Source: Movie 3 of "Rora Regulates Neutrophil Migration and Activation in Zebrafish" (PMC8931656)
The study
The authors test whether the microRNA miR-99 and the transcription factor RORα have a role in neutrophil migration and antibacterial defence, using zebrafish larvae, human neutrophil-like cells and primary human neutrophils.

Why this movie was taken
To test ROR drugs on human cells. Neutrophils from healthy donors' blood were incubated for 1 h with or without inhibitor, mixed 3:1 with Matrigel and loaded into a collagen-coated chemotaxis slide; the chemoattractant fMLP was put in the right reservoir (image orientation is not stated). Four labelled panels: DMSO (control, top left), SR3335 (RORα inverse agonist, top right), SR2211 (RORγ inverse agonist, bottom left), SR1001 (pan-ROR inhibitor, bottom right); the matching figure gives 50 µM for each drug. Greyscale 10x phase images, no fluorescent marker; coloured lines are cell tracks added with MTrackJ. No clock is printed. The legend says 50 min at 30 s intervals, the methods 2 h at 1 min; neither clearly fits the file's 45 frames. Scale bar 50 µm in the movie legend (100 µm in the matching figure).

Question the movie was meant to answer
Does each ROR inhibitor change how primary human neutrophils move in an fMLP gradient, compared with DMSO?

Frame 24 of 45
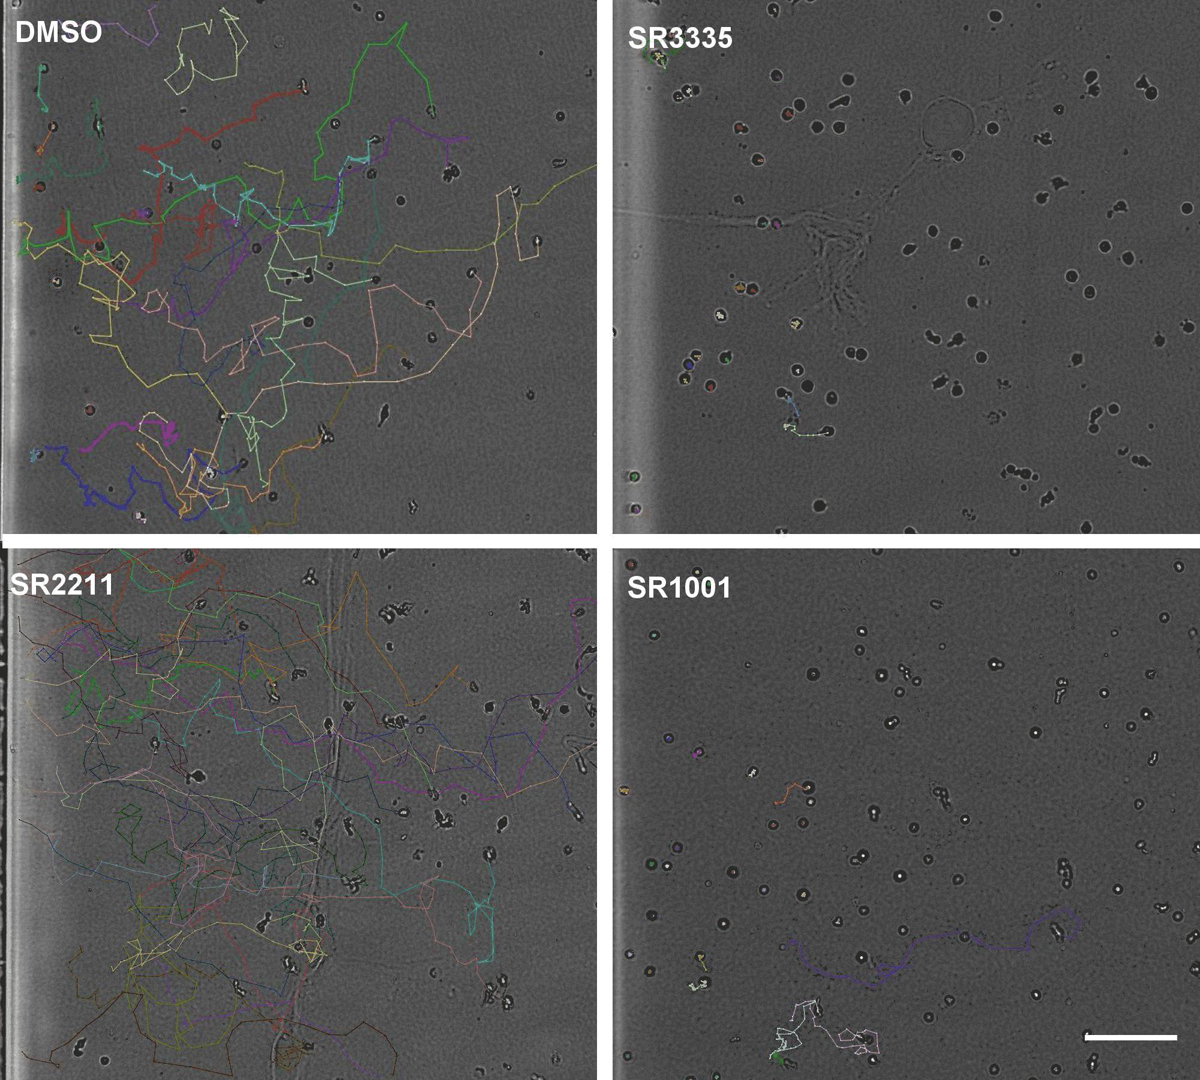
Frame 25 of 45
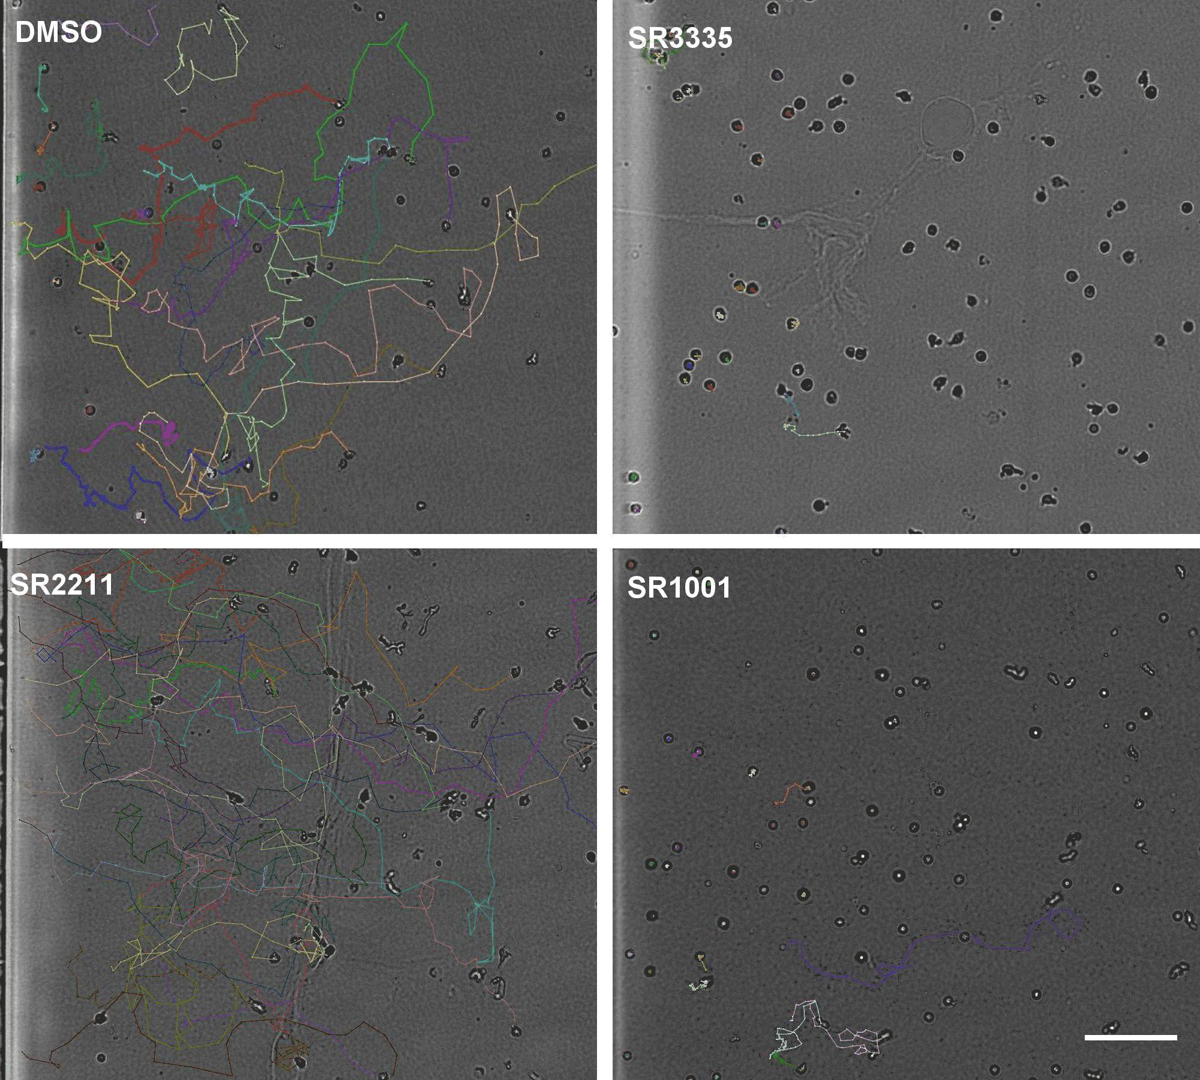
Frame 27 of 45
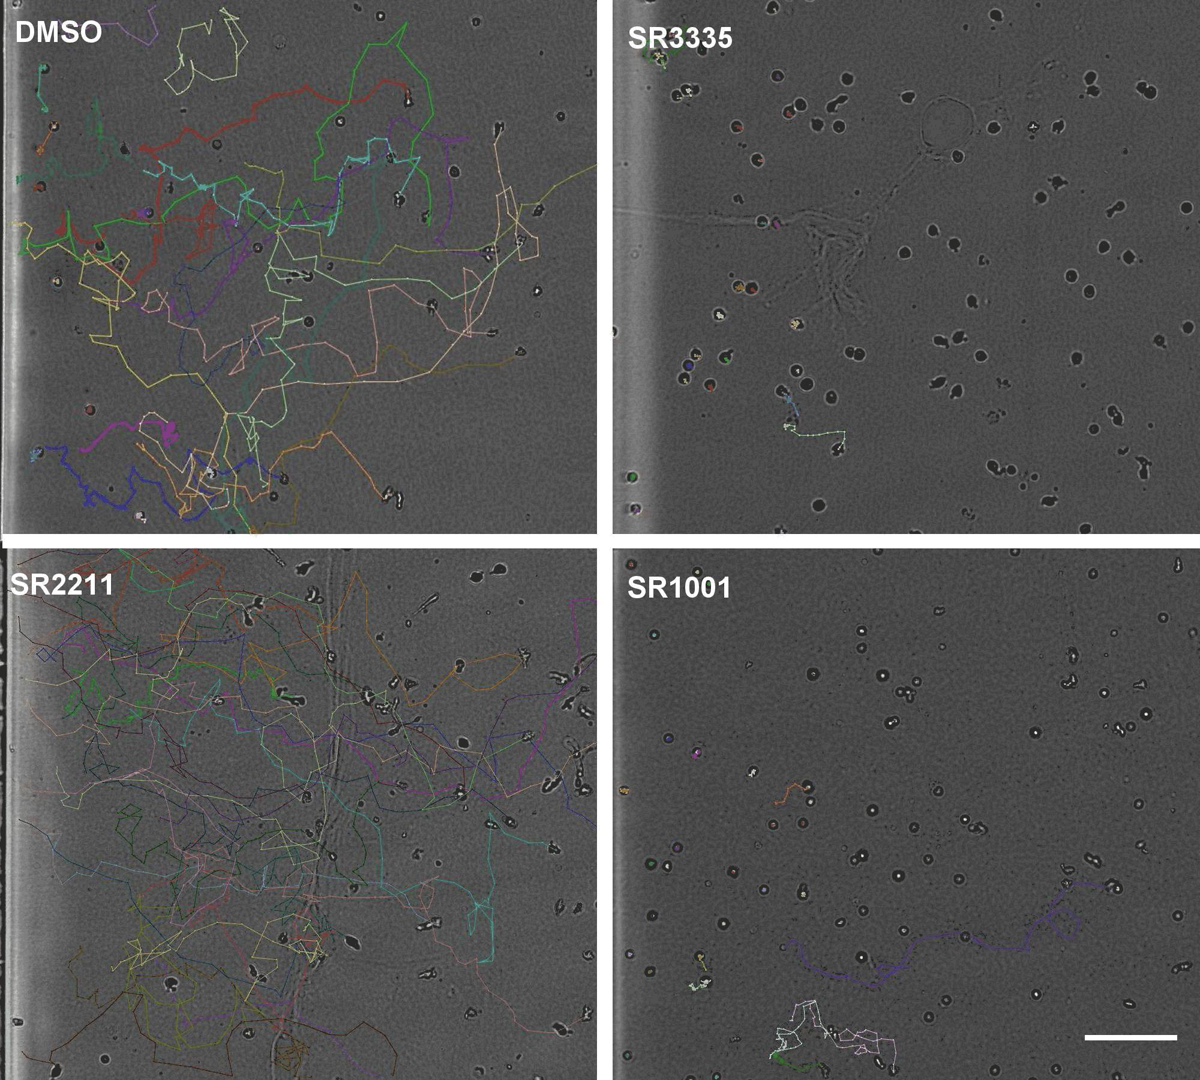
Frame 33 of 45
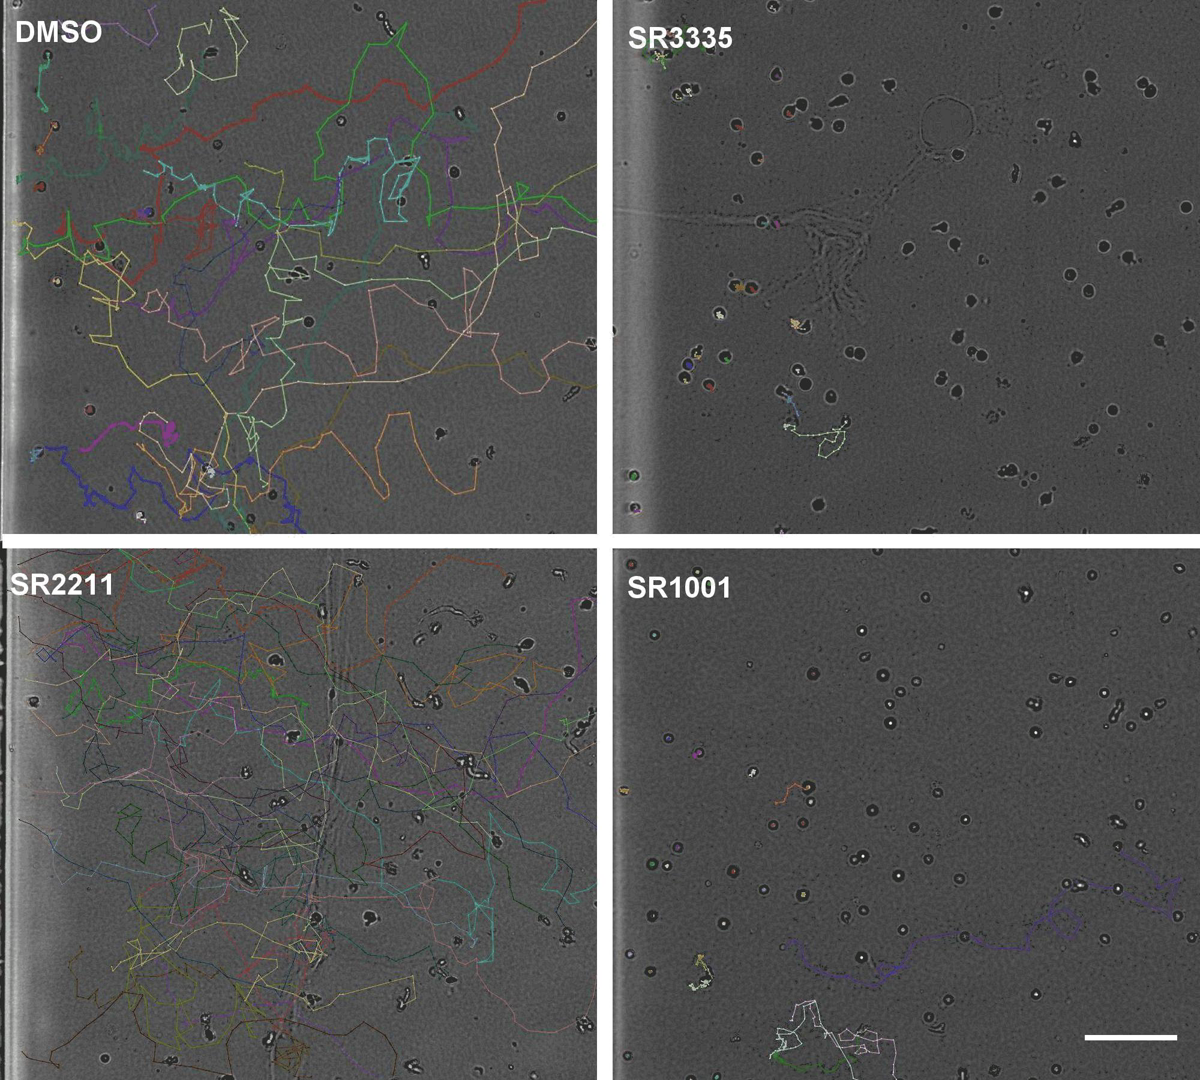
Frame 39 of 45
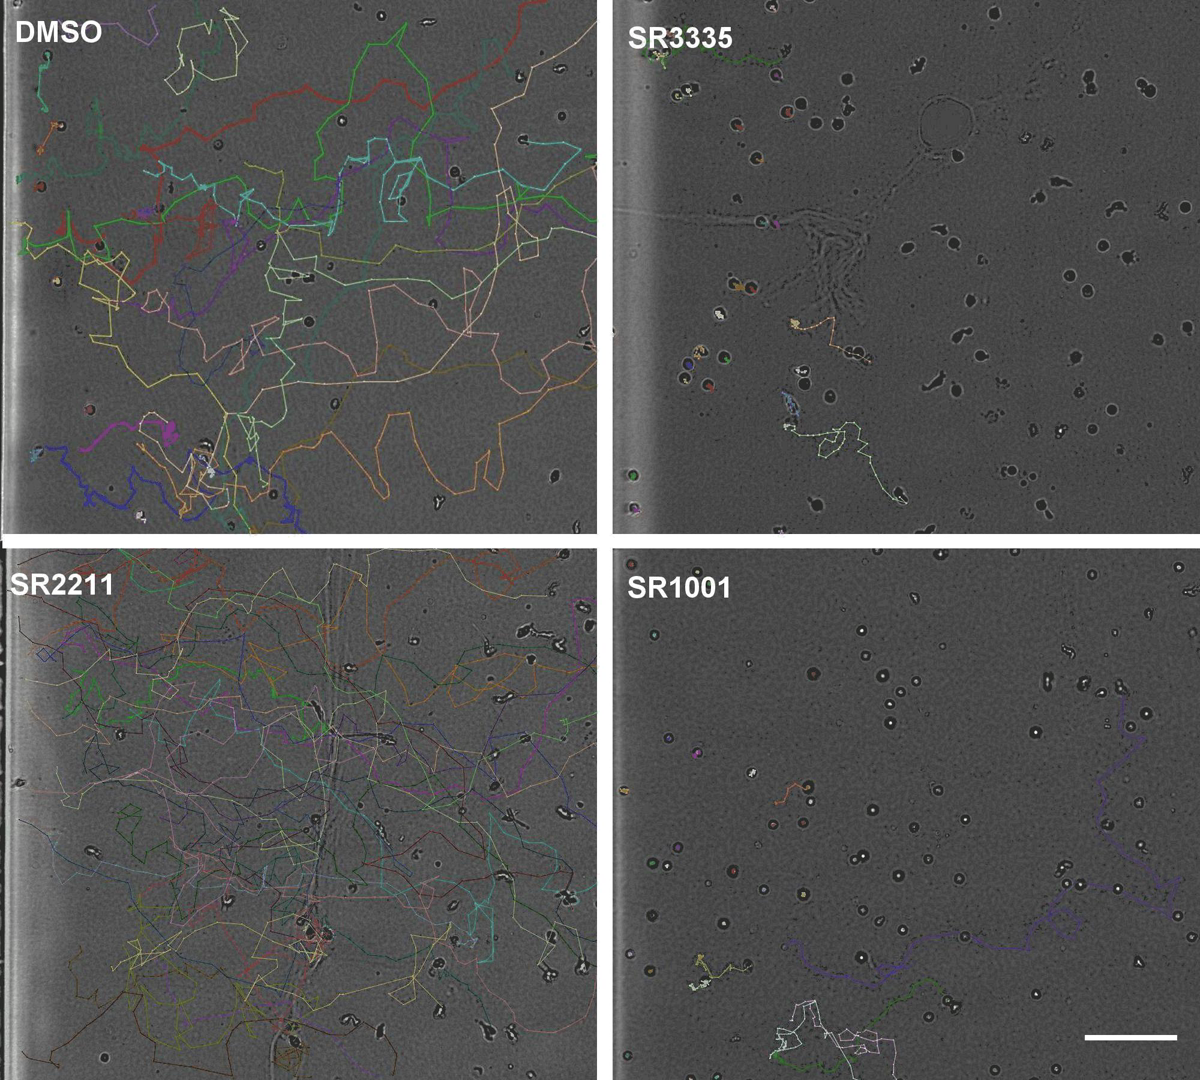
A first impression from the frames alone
Several SR3335-treated neutrophils seem to wake within a few frames of each other and close together. In the close-ups, the second runner leaves the fibre tip at about frame 33. In the same few frames, a cell in the round group near the edge becomes elongated, a cell above the first runner's starting point lengthens, and a round cell between the runners becomes stretched and bright-edged. Adjacent round cells stay unchanged. The notes treat the late starts as separate events. Clustering in time and space would suggest a local trigger, such as late fMLP arrival or an LTB4-type relay from the first runner, which had been circling nearby since about frame 24. This is inference from few cells, and chance or a focus change could mimic it.

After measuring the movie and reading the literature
Late-starting neutrophils: near-simultaneous starts are probably chance
Three of about 50 drug-treated neutrophils that were still resting in this panel changed shape within about four frames of each other in one corner, but cells here start at many times and places, nine of the twelve resting cells in the same area did nothing, and most tests cannot tell the trio from chance.

What decides this question cannot be run here: blinded scoring of replicate raw movies, a block of LTB4 receptors, a gradient tracer. The tests that could be run mostly, but not all, go against a local trigger.

In the SR3335 panel 3 of the 4 claimed cells do change. A second runner leaves at frames 32-33, the top cell of a chain near the edge elongates from 33, and a round cell between the runners stretches at 34-35. Untouched round cells keep their halo, core and area, so focus is not the reason; brightness steps fall at 20, 25 and 27. The fourth cell was misread: it was amoeboid at frames 1-11 and active again from 23. Two of the three had bulged briefly well before frame 32.

Is the coincidence more than chance? Starts are spread from about frame 5 to 42, and automatic onsets show no space-time clustering at 18 settings (p = 0.27-0.83). A tracker list reaches p = 0.06 at its tightest setting, with two of the trio added by eye. Left-side activity is not raised at frames 32-37. Against this, my unblinded by-eye list clusters within 150 px (p = 0.001-0.008 in full; 0.007-0.03 reduced). A last test also went against me: 3 of 12 at-risk cells within 130 px of the first runner started, versus 0 of 38 farther away, and the trio is closer to it than random cells (p = 0.008; 0.045 within the left zone). Trio and runner were picked because they were seen together, so these values are too favourable by an unknown amount.

A relay fits the detail poorly. Neither of the 2 at-risk cells within 60 px and only 1 of 5 within 80 px started; two of three responders were over 100 px away. A top-left cell about 290 px off set off again at about 33. Later starts on the left are a non-significant trend. LTB4 release by fMLP-stimulated neutrophils is known (PMC8262914), but nothing here measures it.

Fig. 4G shows both runners and 4H a few fast cells; start times are not discussed in the passages I read. The 2 other movies opened are zebrafish and cannot test this.

My conclusion: three real shape changes, most likely independent and grouped by chance (about 65%). A regional effect or relay in this one panel is not excluded.

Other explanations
1. Regional heterogeneity of gel, cells or drug, giving loose regional timing without signalling (about 13%). FOR: by-eye clustering at 150 px; trio confined to one corner. AGAINST: absent from automatic onsets.
2. LTB4-type relay from the first runner (about 10%). FOR: such release is known in fMLP-stimulated human neutrophils; trio closer to the runner than random at-risk cells (p = 0.008; 0.045 in the left zone); between-runners cell at 62-97 px. AGAINST: 0 of 2 at-risk cells within 60 px and 1 of 5 within 80 px started; 9 of 12 within 130 px did not. Cell (221,399), not among the automatic seeds, came as near as 24 px and stayed rounded. The other two responders were at 102-140 and 130-170 px. The fourth claimed cell was active before frame 32. Nothing chemical was measured.
3. Late fMLP front at the left edge (about 6%). FOR: weak trend of later starts on the left; right-zone automatic onsets lean early. AGAINST: trend not significant (rho -0.35, p = 0.17; -0.30, p = 0.23); some left cells active at frame 1 or starting at 14-21; image orientation not stated.
4. Contact-driven starts (about 4% for this group). FOR: elsewhere an active cell touches a round one at 28-29, which then leaves. AGAINST: no runner touches the trio before its starts.
5. Focus, illumination or overlay artefact (about 2%): checks argue against it; overlays do hamper outlines.

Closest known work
Nearest: PMC8262914 (opened): exosomes from fMLP-stimulated neutrophils carry LTB4, polarize resting neutrophils and are proposed to recruit neighbours. Same: human neutrophils, fMLP, activation of resting cells. Differs: measured and perturbed LTB4; no ROR drug, no start-time clustering. It replaced a retracted version (PMC8262912, search only). What would be left as new is clustered starts under SR3335, and that is not established here.
PMC6422936 (opened): about 10% of dHL-60 cells migrate without chemoattractant. Same: only a fraction of cells moves. Differs: cell line, microfluidic maze, LPS.
PMC7372224 (abstract only): cooperative swarming in damaged tissue; aggregation not seen here.
PMC8931656 (source, opened): same movie; mean velocity only.

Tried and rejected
Focus or exposure step: not supported. Gated nearest-neighbour tracking: usable for isolated cells only. Shape overlap with the frame 1-6 outline: 71 seeds, misses some doublets and overlay-covered cells, including the second runner and (221,399) as a seed. Triplet excess p = 0.0006: came largely from lower-right starts at 20-22, one an already elongated cell; p = 0.13 without the two doubtful cells. Radius-75 scan: no more than two onsets together. Left-to-right arrival trend: not significant. Distance-to-runner test: went against my reading (p = 0.008, 0.045 in the left zone), kept with the caveat that trio and runner were chosen afterwards. SR1001: by eye only. Opening the supplement as an image failed.

